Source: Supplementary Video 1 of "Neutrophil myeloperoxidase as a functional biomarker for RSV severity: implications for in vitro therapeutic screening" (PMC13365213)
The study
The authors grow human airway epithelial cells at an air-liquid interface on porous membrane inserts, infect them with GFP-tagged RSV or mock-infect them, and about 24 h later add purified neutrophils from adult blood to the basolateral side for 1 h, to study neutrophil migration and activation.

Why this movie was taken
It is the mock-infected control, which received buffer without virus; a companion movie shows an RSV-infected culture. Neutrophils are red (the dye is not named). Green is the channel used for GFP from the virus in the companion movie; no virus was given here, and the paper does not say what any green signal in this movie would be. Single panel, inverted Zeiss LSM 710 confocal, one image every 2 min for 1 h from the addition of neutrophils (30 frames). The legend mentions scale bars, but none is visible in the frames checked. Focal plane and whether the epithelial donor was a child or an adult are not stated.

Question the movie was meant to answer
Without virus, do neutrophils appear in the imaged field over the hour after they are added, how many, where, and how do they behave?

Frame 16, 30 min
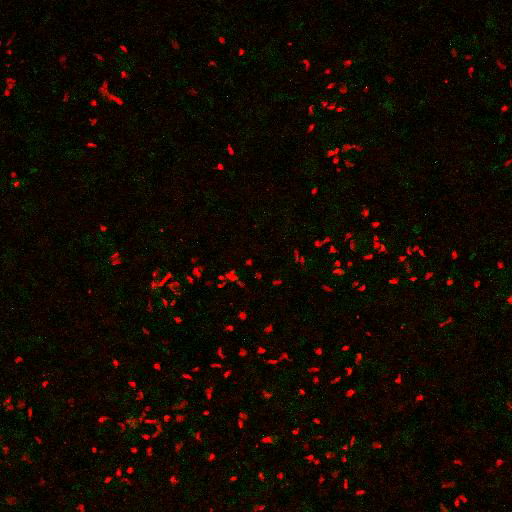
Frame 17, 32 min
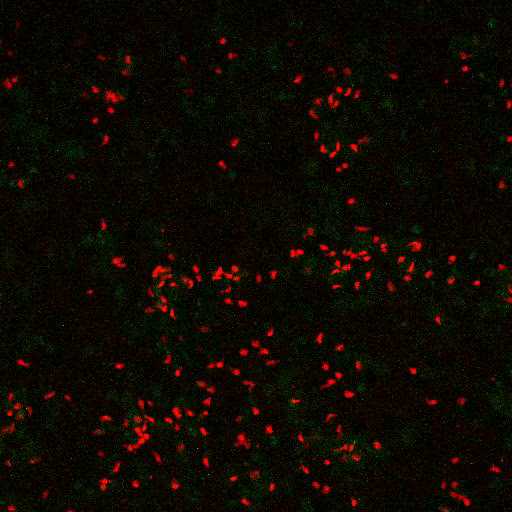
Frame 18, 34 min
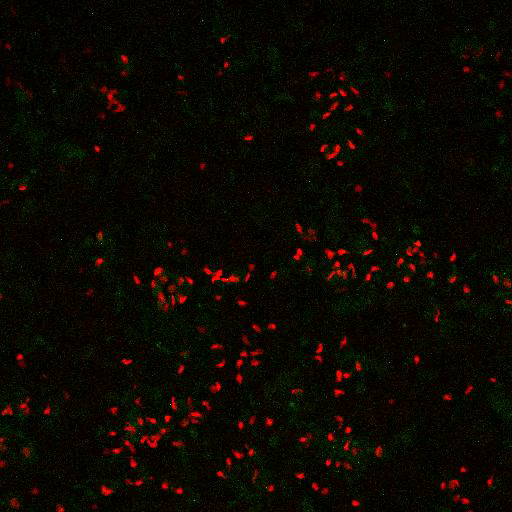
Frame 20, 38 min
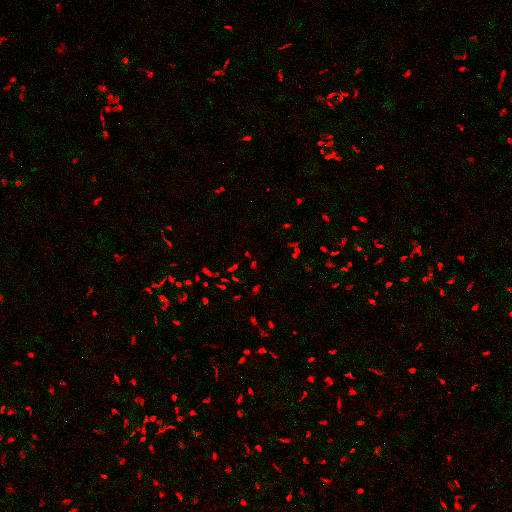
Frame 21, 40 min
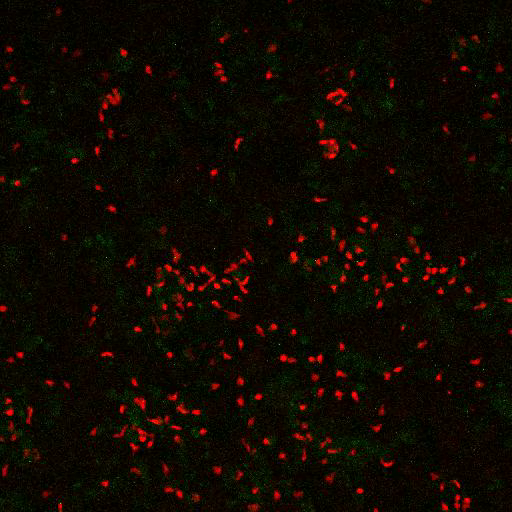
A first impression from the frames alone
One loose neutrophil column resolves into two lasting gathering sites on uninfected epithelium. Seen: a loose column at 28-30 min becomes an open oval at 32-34 min, then splits into two compact groups by 36-38 min. Both keep their places to 58 min while alternating between clump, ring and rosette, unlike most groups elsewhere. Inference: each site has a small anchor, such as favoured pores, an adhesive spot, a weak junction, a dying epithelial cell or a local chemoattractant source. Members seem to rearrange while the place stays fixed, which points to the site more than to a stuck aggregate. Known from related work cited in the notes: neutrophils can cluster basally before breaching airway epithelium as groups. These could be baseline entry sites that exist without virus, but crossing is not shown.

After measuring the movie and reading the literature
Neutrophils gather at fixed spots on uninfected epithelium
In one movie of virus-free airway epithelium, neutrophils gather into two small clusters, one a lasting hollow ring, that keep their places for about 20 minutes in an area already slightly brighter in the green channel before neutrophils arrived; why they gather there is untested.

What is missing comes first: there is one mock movie, no depth information, no bare insert and no stain for pores, junctions or dying cells. Cause and crossing are therefore untested.

Neutrophils added beneath this virus-free epithelium do not spread evenly. Right of centre in the sparse upper field, cells build up, form an open oval at 32-34 min, and by 36-38 min occupy two compact groups that stay until 58 min. Each holds about four to seven cells, and both centres wander only a few pixels. They are the two most persistently occupied places in the movie, above chance at the same local density and above green-weighted placement. Drift, saturation and repeated frames do not explain them.

The first reading needs correcting. Upper and lower accumulations were already distinct near 22-24 min, and the middle then thinned. The upper site is a nearly static ring around an unlabelled core; only the lower clearly changes outline while staying put. Seven hotspots here and eleven in the RSV movie exceed their nulls, so lasting groups are not special to these sites or to absence of virus.

A clue to cause comes from the faint green signal present before neutrophils arrived. Late occupancy rises about eight-fold from the dimmest to the brightest green tenth, or four-fold after correcting broad illumination. The link exceeds shifted controls, holds with the first frame only and without the hotspots. Six of seven hotspots lie in the brightest fifth. Yet only five of 85 bright green peaks have a hotspot nearby, one quadrant is marginal, and the patch middle is fairly bright but sparse. In the RSV movie the link is absent over the whole frame, where viral GFP dominates, and weak outside GFP, with four of eight hotspots in the brightest fifth. Green is thus at most a bias in this culture, and may report cell type, thickness or height. Neutrophil brightness and sharpness argue against a simple focus effect. Swarming around an unlabelled cell remains a serious rival, although no red cell at either core was seen to fade beforehand.

The source paper prints a 36-min still containing both groups; the passages and figures read do not discuss them. The nearest paper, PMC11334017, reports clustering from 10-20 min, mentions clusters on mock cultures, and ties one RSV cluster to a dying neutrophil. Other work shows patchy groups breaching epithelia under chemoattractant or bacterial drive. What remains new is modest: place-holding clusters on mock tissue, associated with a prior tissue signal in one movie.

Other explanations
1. Self-organised swarm around a dying neutrophil or other unlabelled cell, placed by chance (25%). For: PMC11334017 reports a neutrophil losing viability stain before clustering on RSV-infected epithelium; the upper ring has an unlabelled core; few bright patches become hotspots. Against: no stationary red cell occupies either core and fades beforehand; core signal is background-like through frames 9-15 or so, then rises as cells arrive. A dying unlabelled cell or an event between 2-min frames is not excluded.

2. Uneven tissue height or one focal plane selecting what is seen (15%). For: green and red may both be stronger where the plane cuts the cells. Against: neutrophils in dim and bright areas have similar peak brightness (141-164) and edge sharpness (0.32-0.34) in late frames, and drift is small. Cells pooling in hollows or against domes overlaps the main explanation and is untested.

3. A few stuck cells (5% for both sites; about 40% as a description of the upper ring). For: the upper ring is nearly static. Against: numbers build up over 20 min and the lower site rearranges.

4. Compression, drift, repeated frames: not the cause. Red-to-green bleed: excluded for the green link, which holds with frame 1 only.

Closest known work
Nearest: PMC11334017 (opened), a closely related airway epithelial RSV model. Same: clustering about 10-20 min after addition; one caption mentions adherence in clusters to mock- and RSV-infected cells. Differs: clustering time course and dying-neutrophil origin are for RSV; mock spacing observed 119 vs expected 169 um. Its introduction says clustering was not seen in uninfected cells earlier. No fixed-site or pre-existing tissue-pattern test in the passages read. Left as new: place-holding clusters on mock tissue and their link to a prior green pattern.

PMC5377939 (opened): neutrophils cross T84 gut epithelium in discrete, uneven clusters, following each other at distinct areas. Differs: fMLP gradient, negligible migration without it.

PMC5557980 (opened): inverted airway ALI cultures; basal clustering, then breach as aggregates. Differs: fMLP or P. aeruginosa drive.

PMC7406857 (opened): adherent clusters on RSV-infected airway cells, fewer and smaller with an LFA-1 inhibitor.

PMC10503216 (endothelial hotspots) and PMC7372224 (swarming): search abstracts only.

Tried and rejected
- Drift, saturation, repeated frames: rejected.
- Chance overlap of moving cells: rejected by three nulls.
- Green link caused by bleed-through or by the hotspots alone: rejected.
- Simple defocus of neutrophils in dim-green areas: not supported.
- A visible red cell at the core that later fades: none found at 2 of 2 sites.
- Green as sufficient predictor of a site: rejected, 5 of 85 peaks.
- Green link as a general rule: not established, weak in the RSV movie.
- Sites being unique: rejected, 7 hotspots.
- Late green in the ring core: not used, possible colour contamination.
- Cell exchange: not measured; nearest matches for isolated cells have a median of 9.5 px per frame against 18.5 by chance, too ambiguous in clusters.

